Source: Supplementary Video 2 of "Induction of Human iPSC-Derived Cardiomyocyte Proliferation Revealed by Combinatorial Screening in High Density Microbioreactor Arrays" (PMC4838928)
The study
The authors build a microfluidic chip with 8100 small culture chambers (each 0.513 mm across, about 20 nL) and use it to test combinations of Wnt, Hedgehog, IGF and FGF pathway activators on cardiomyocytes made from human iPSCs (line C32).

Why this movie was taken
It shows live cells on the chip at the end of the factor treatment. Day 15 differentiated cells, typically about 80% cardiomyocytes and 20% non-myocytes (mostly stromal cells), were dissociated, seeded on gelatin, left 2-3 days to attach, then perfused with CHIR99021, Purmorphamine, IGF-1 and FGF-2 in various combinations (24 h or 3 days; the paper gives both). The frames are a single transmitted-light view, apparently phase contrast, with no fluorescent marker; the curved lines appear to be the chamber wall. Which treatment this chamber received, the frame interval and the scale are not stated, and no clock or scale bar is visible.

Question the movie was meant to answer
What do the cells look like in the chamber at this stage, and is there any contractile activity, and if so where?

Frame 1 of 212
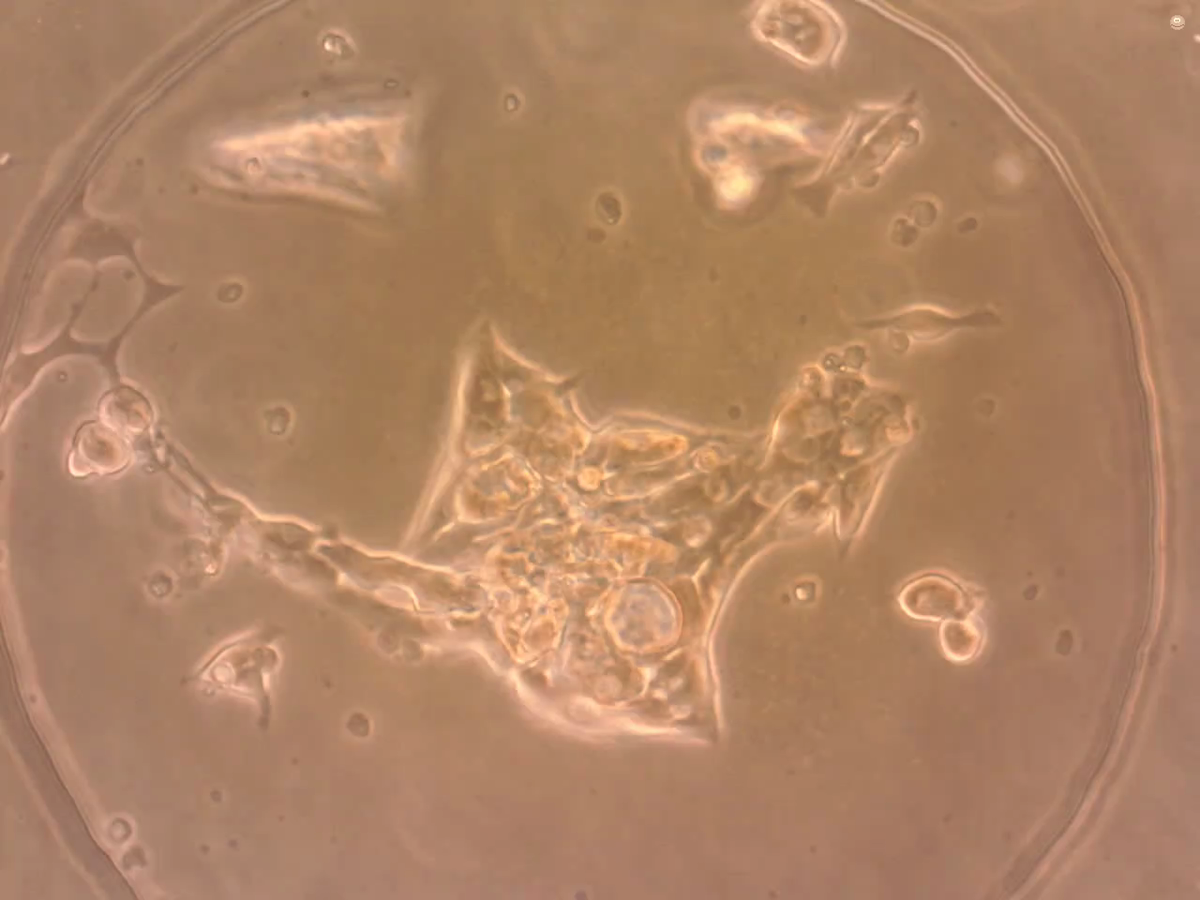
The cells here are human iPSC-derived cardiomyocytes with a minority of stromal cells, replated on gelatin after dissociation and then exposed to some combination of Wnt, Hedgehog, IGF and FGF activators. In cardiomyocytes generally, spontaneous depolarisation lets calcium in, sarcoplasmic reticulum release amplifies it, and sarcomeres shorten; gap junctions can carry the impulse so that touching cells beat together. The movie tests whether these cells still contract after treatment, and whether any beating is shared or confined to particular cells.

The survivors have not formed a continuous sheet. Most have gathered into one thick central island, joined to a smaller cluster on one side and, on the other, to a multicellular cord reaching toward two rounded cells near the wall. The island's inward-curved edges, stretched between pointed corners, suggest that actomyosin tension is pulling against a few firm adhesions, though stromal cells could generate this as well as cardiomyocytes. A large, smooth round body within it may be a vacuole or a swollen cell. Thin, flat, branched cells by the wall are probably stromal, while scattered isolated cells lack visible contact with the island and so probably any electrical coupling to it. Without a marker, identities stay tentative, and a single frame cannot show beating.

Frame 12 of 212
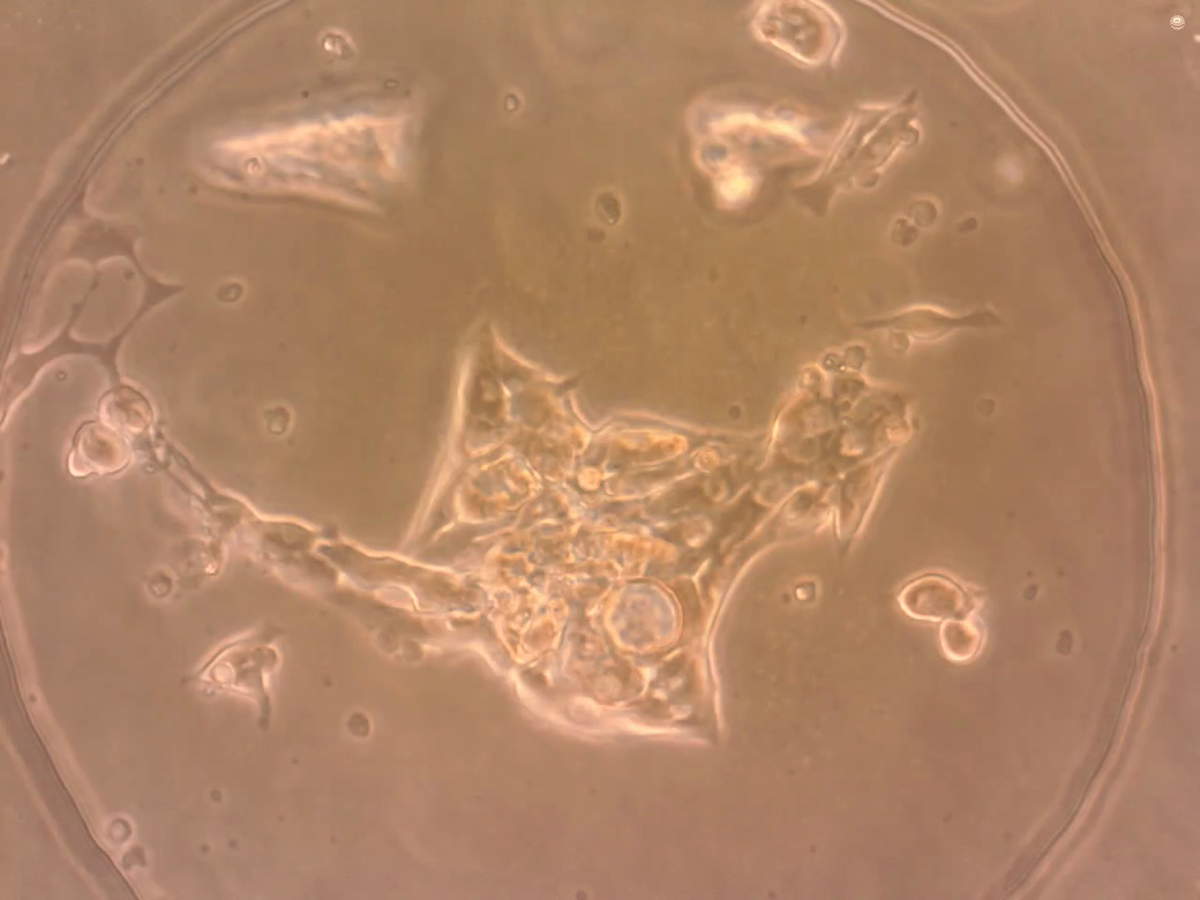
The wedge-shaped group of cells above the island, out of focus and apart from it, contracts. It lies extended through about frame 5. From frame 6 its middle is drawn toward its broad end, by about a micrometre if the wall line marks the 0.513 mm chamber, and by frame 12 the movement is almost complete. A quick, directed pull of this kind suits cardiomyocytes: calcium entering at depolarisation triggers release from the sarcoplasmic reticulum and the sarcomeres shorten. Slow crawling of stromal cells would hardly move them this far in six frames.

The island, its side cluster and the cord stay at mechanical rest meanwhile, with pointed corners and inward-curved edges unchanged, as steady actomyosin tension against adhesion would leave them. The twitch in the separate group therefore does not reach the island. Quiet here is not yet proof that the island is silent. Single human iPSC-derived cardiomyocytes have been recorded at 12 to 66 beats per minute (PMC3984432), so if the movie runs near 30 frames per second, twelve frames fit easily within diastole.

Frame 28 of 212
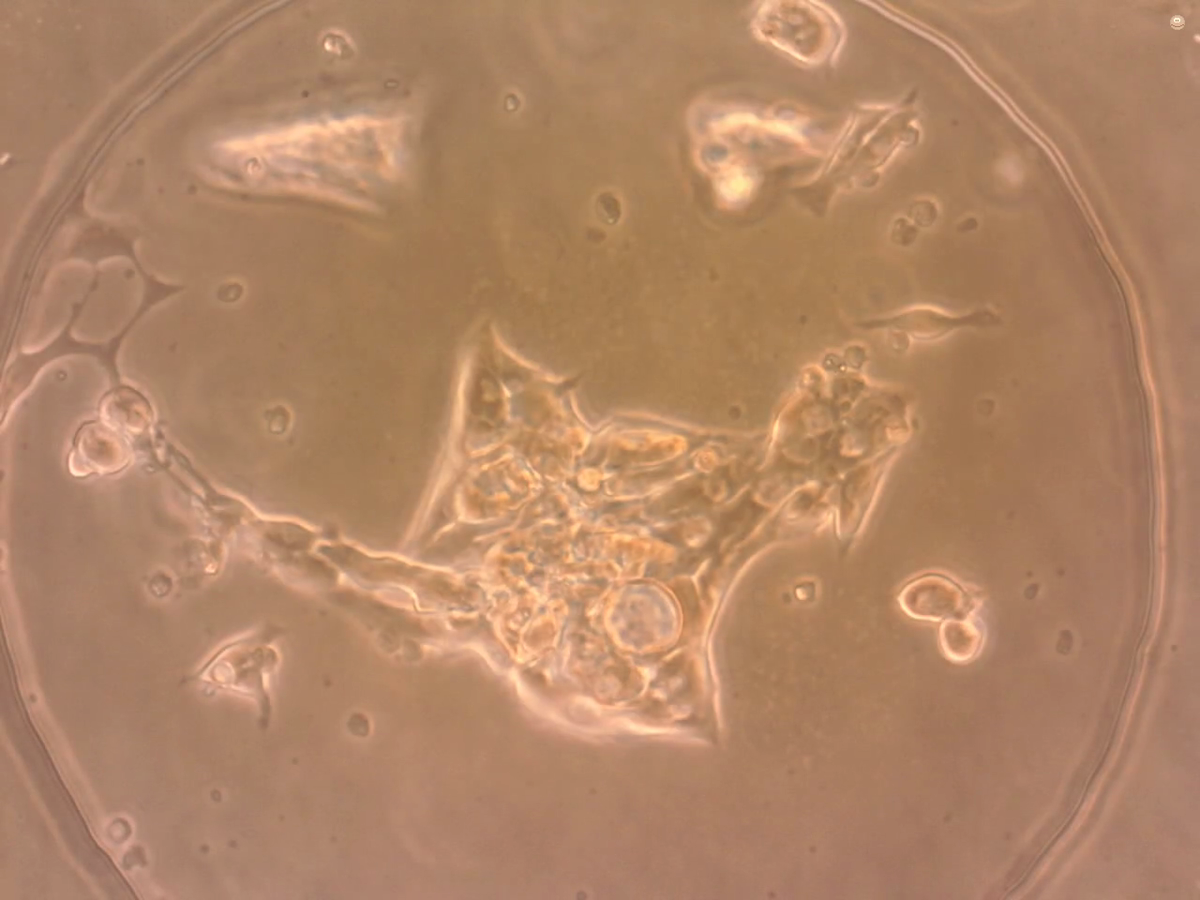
The wedge-shaped group holds its contraction until about frame 20 and then begins to relax; by frame 28 roughly a third of the shortening has been undone. Contraction was quick and release is slower, as in cardiomyocytes generally, where force falls only as calcium is pumped back into the sarcoplasmic reticulum and leaves the cell.

The island stays at rest almost to the end, its corners, concave edges, side cluster and cord fixed. In the last frame, cells across it start to move inward together, including those at its concave edge and at the root of the cord. The movement is still small, about a third of a micrometre in some of the cells above the large round body, but it appears in many places at once, which suits the start of a shared contraction better than crawling or rearrangement of a few cells. The wedge-shaped group is already lengthening as the island starts, so the two probably answer to different pacemakers.

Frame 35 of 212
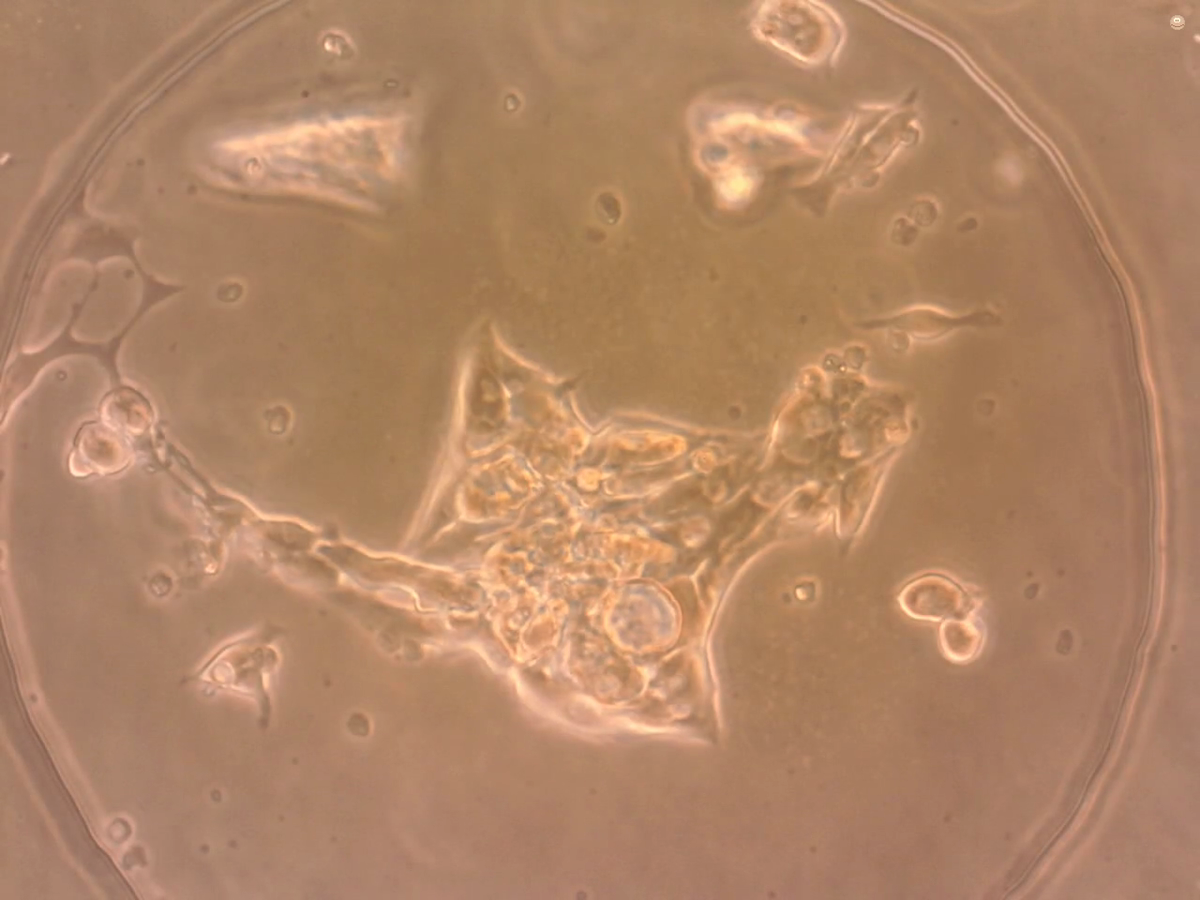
The whole island contracts. Between frames 28 and 35 its outer cells move inward together, reaching over nine tenths of their eventual shortening. Cells above the large round body travel farthest, about a micrometre toward the middle; the concave edge facing the side cluster moves by somewhat less, and the pointed corners, pinned by firm adhesions, by only about a third. The opposite edges converge, so this is shortening rather than drift, and the chamber wall and bare floor do not share it. Cardiomyocytes excited together, probably through gap junctions, would produce this.

The cord and the rounded cells at its far end are pulled toward the island, and the side cluster moves in too. Movement is greatest at the cord's root and smaller farther out, so the cord is probably towed; the side cluster could be towed or beating with the island. Shortening is not uniform: cells under the upper concave edge are first drawn down and then swing back up, so regions probably pull at slightly different times. The round body is carried along without clear shortening of its own. The wedge-shaped group continues to lengthen.

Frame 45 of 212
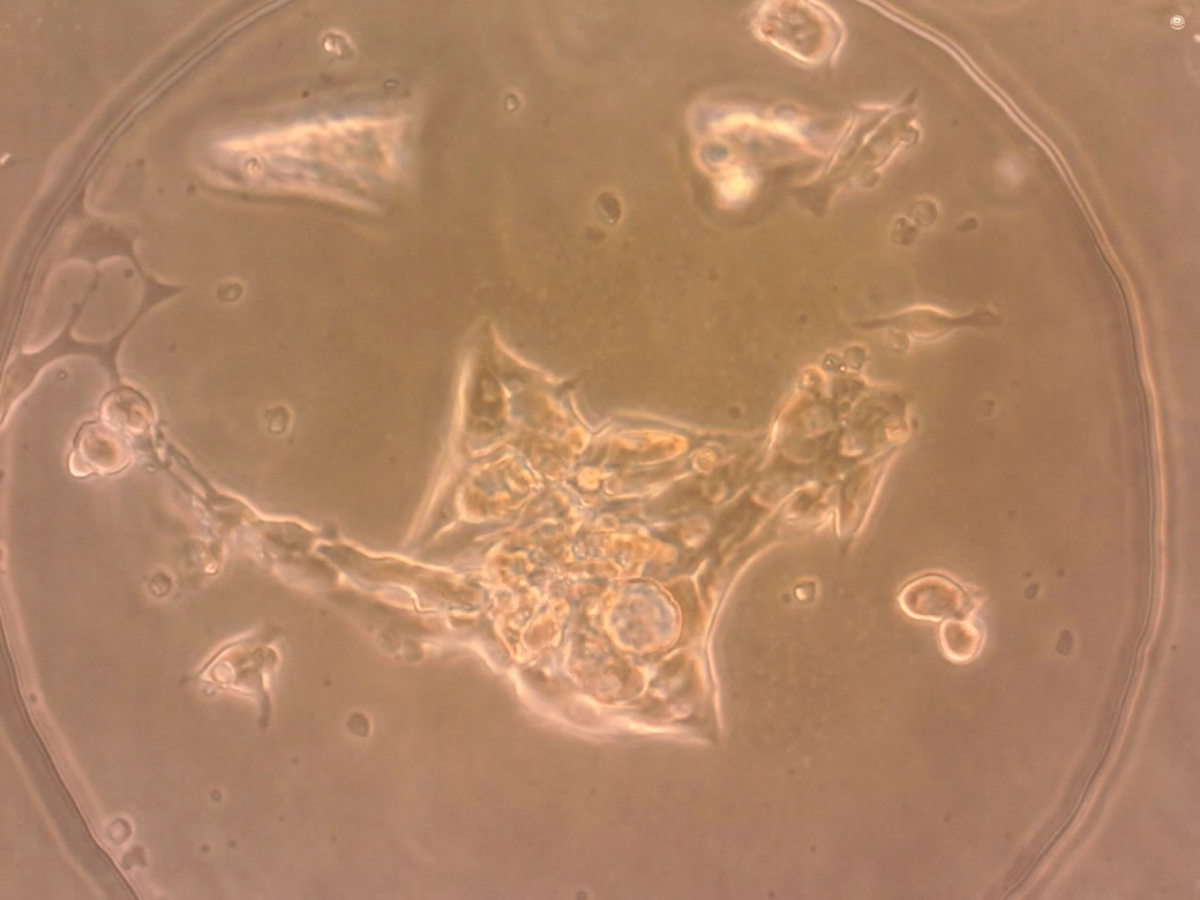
The island reaches full contraction and starts to relax. Shortening peaks at about frames 38 to 41, some 10 to 13 frames after onset, and about 15 percent has been released by frame 45. If the movie runs near 30 frames per second, the rise takes about a third of a second, within the 164 to 451 ms reported for contraction of single human iPSC-derived cardiomyocytes (PMC3984432). The concave edge facing the side cluster begins to return before the cord root does, so relaxation, like contraction, is not perfectly uniform.

The cord and its terminal rounded cells stay drawn toward the island while tension lasts, which fits a passive tether under load. The large round body has moved only about a third of a micrometre, less than the cells above it, so it is probably carried rather than driving the beat. At about frame 45 a small, branched cell or cell pair below the cord, with no visible contact with the island, starts a movement of its own; its lower side edges inward while the island is already letting go.

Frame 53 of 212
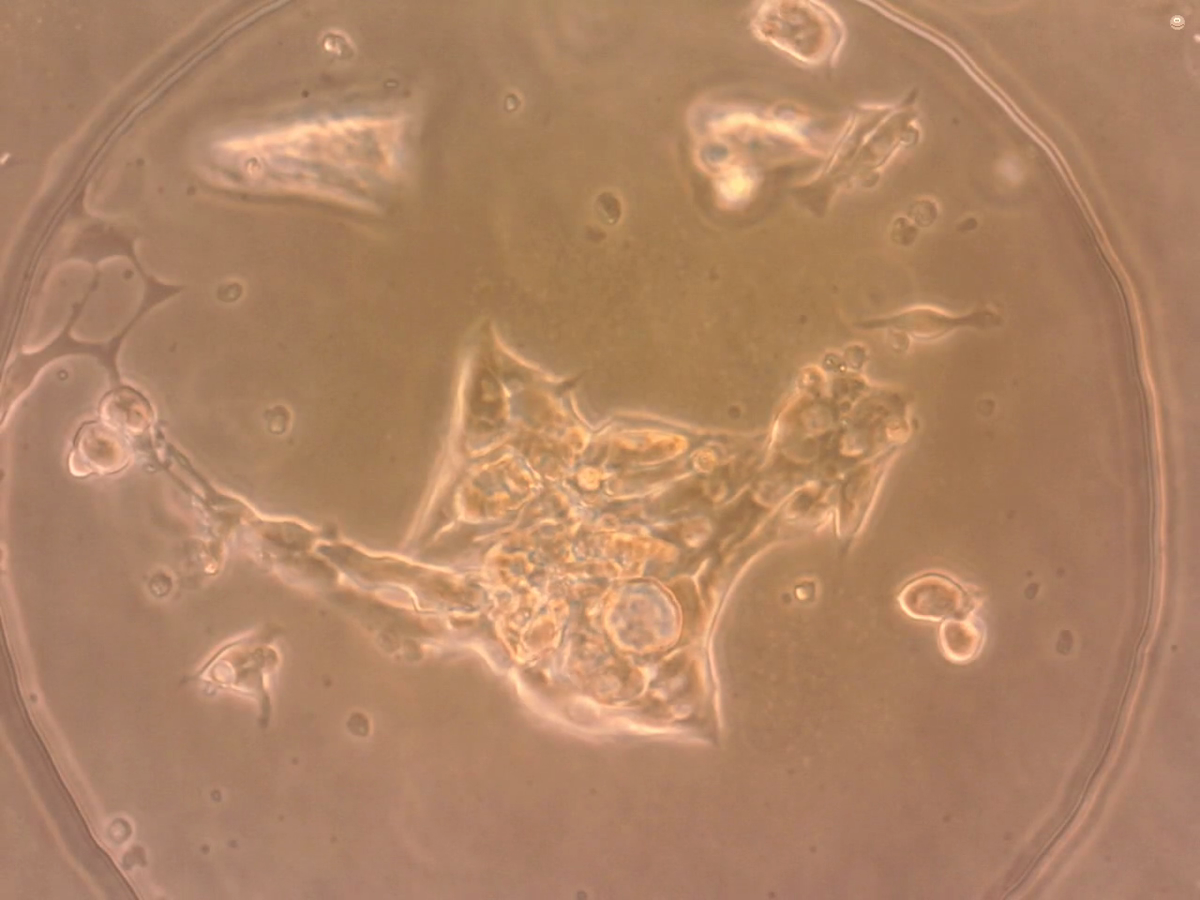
The island relaxes as a unit while a separate cell twitches. Between frames 45 and 53 the island gives back roughly half of its shortening, from about 85 to 35 percent of the peak: the concave edges move outward, the interior cells return from the middle, and the cord and side cluster slide back with them. Falling calcium lets cross-bridges detach, and stretched adhesions, neighbours and the cord probably help to pull the cells out again.

The small branched cell or pair below the cord contracts at the same time. Its lower side is drawn inward by about half a micrometre, peaks near frame 49 and is halfway back by frame 53. The floor around it and nearby cells do not move with it, and the timing is opposite to that of the island, so towing does not explain it. It is probably a cardiomyocyte with its own pacemaker, beating without visible contact with the others. The paired rounded cells on the other side of the island remain still.

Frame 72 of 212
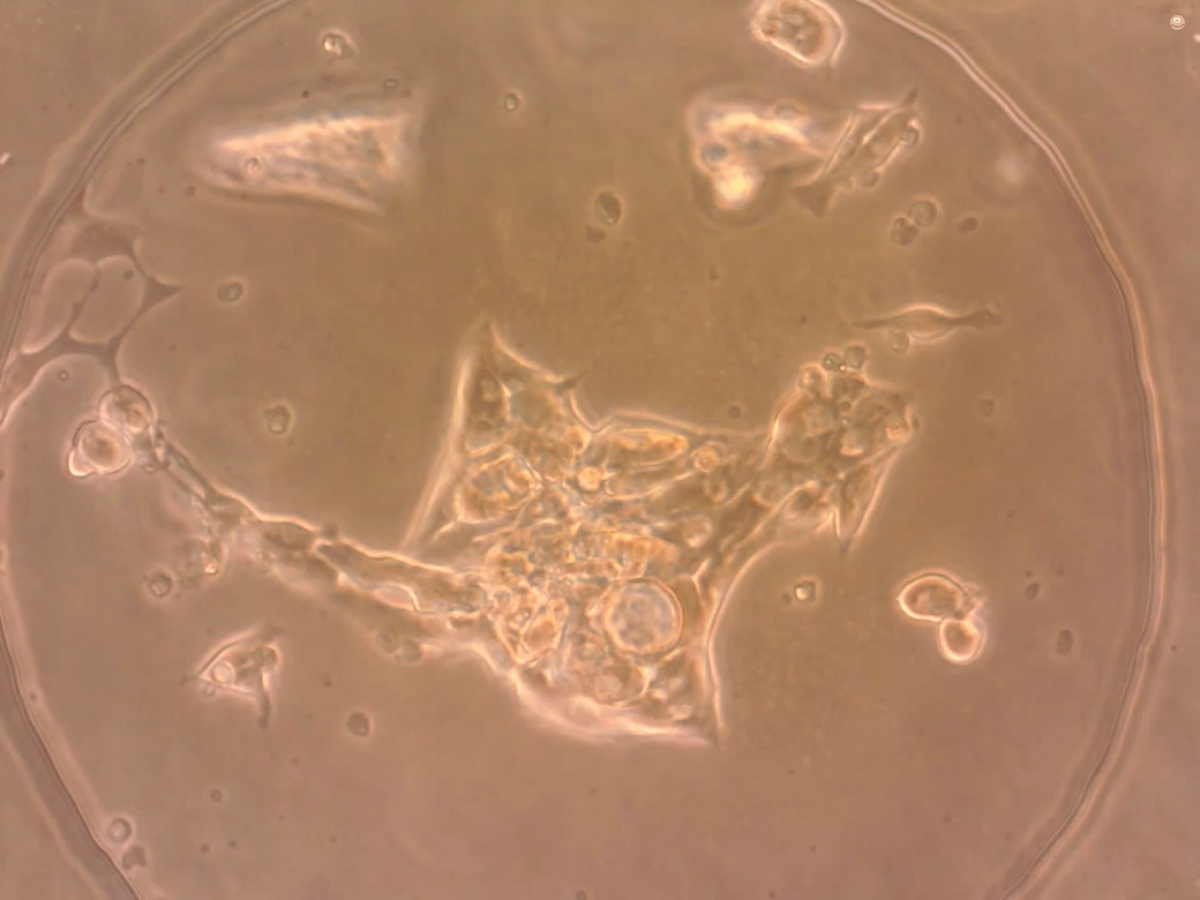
The island finishes relaxing and returns to rest. About a third of its shortening remains at frame 53, a fifth at frame 60 and almost none at frame 72, so the first part of the release is quick and the last part slow. At 30 frames per second, the fall from peak to a fifth would take roughly 0.6 to 0.7 seconds, near the upper end of the 202 to 612 ms reported for whole relaxation in single human iPSC-derived cardiomyocytes (PMC3984432). A slow tail is expected in a multicellular island, where cells may let go at different moments and passive, viscous neighbours slow the return.

The island recovers the outline it had before the beat, so its corners have kept their adhesions. The cord, its terminal rounded cells and the side cluster go back with it. The small branched cell below the cord lengthens again as well, and the wedge-shaped group is extended. All the beating groups are now in diastole together, although they reached it at different times. The abrupt small change at frame 72 comes from video encoding and is not a twitch.

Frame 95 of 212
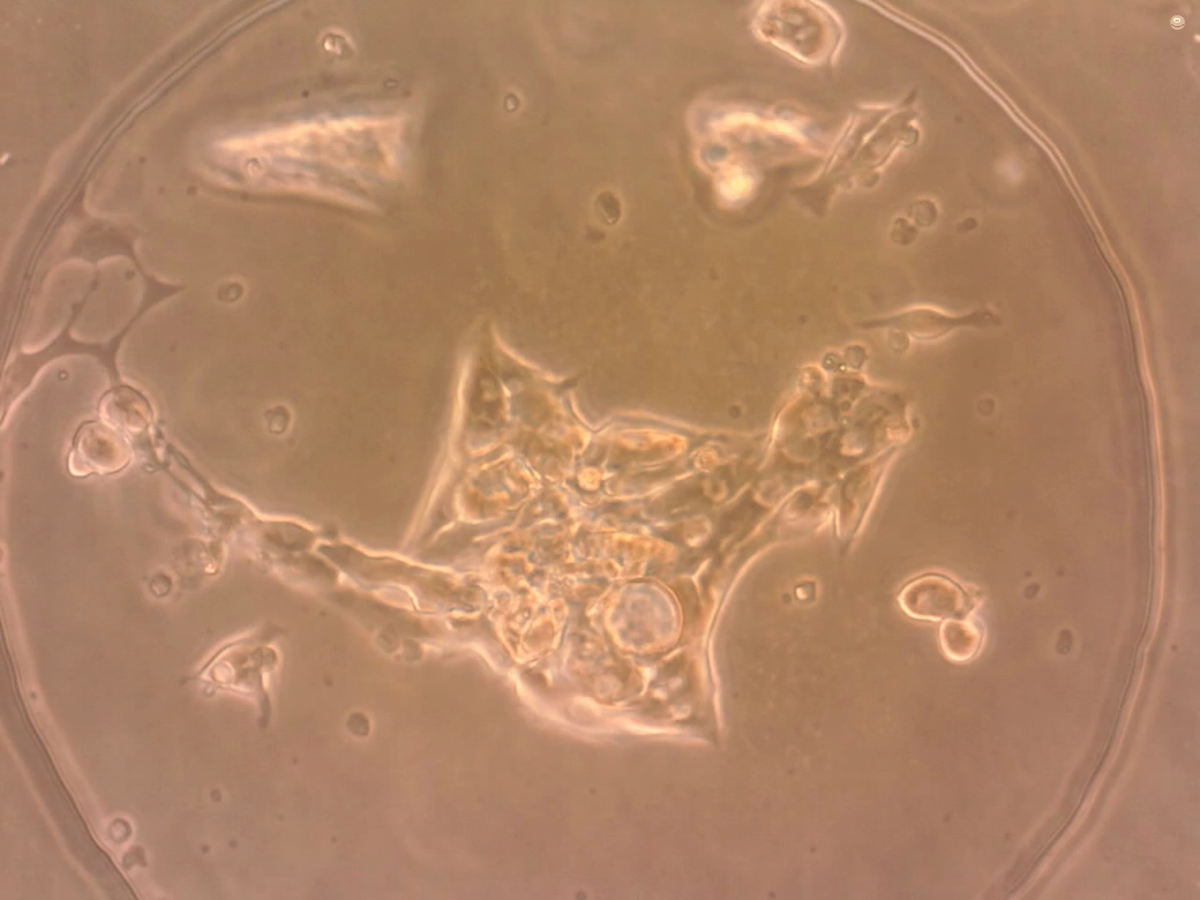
The island and the other beating groups stay in diastole for most of this interval. Calcium is presumably low in the cytosol, while pacemaker depolarisation builds toward the next threshold. The island's corners, concave edges, side cluster and cord hold the positions they had before the first contraction. The wedge-shaped group stays extended and the small branched cell below the cord makes no twitch, so even their separate rhythms fall silent here.

By frame 95 cells in the lower island and along its left edge may be starting to tighten again, but the movement is only a few percent of a full beat and cannot be called a contraction on its own. If it is one, about 67 frames separate it from the first onset. At 30 frames per second this would be a little over two seconds, inside the range reported for single human iPSC-derived cardiomyocytes (PMC3984432). The frame rate is not stated, so that conversion remains a guess. The small jump at frame 91 is an encoding refresh.

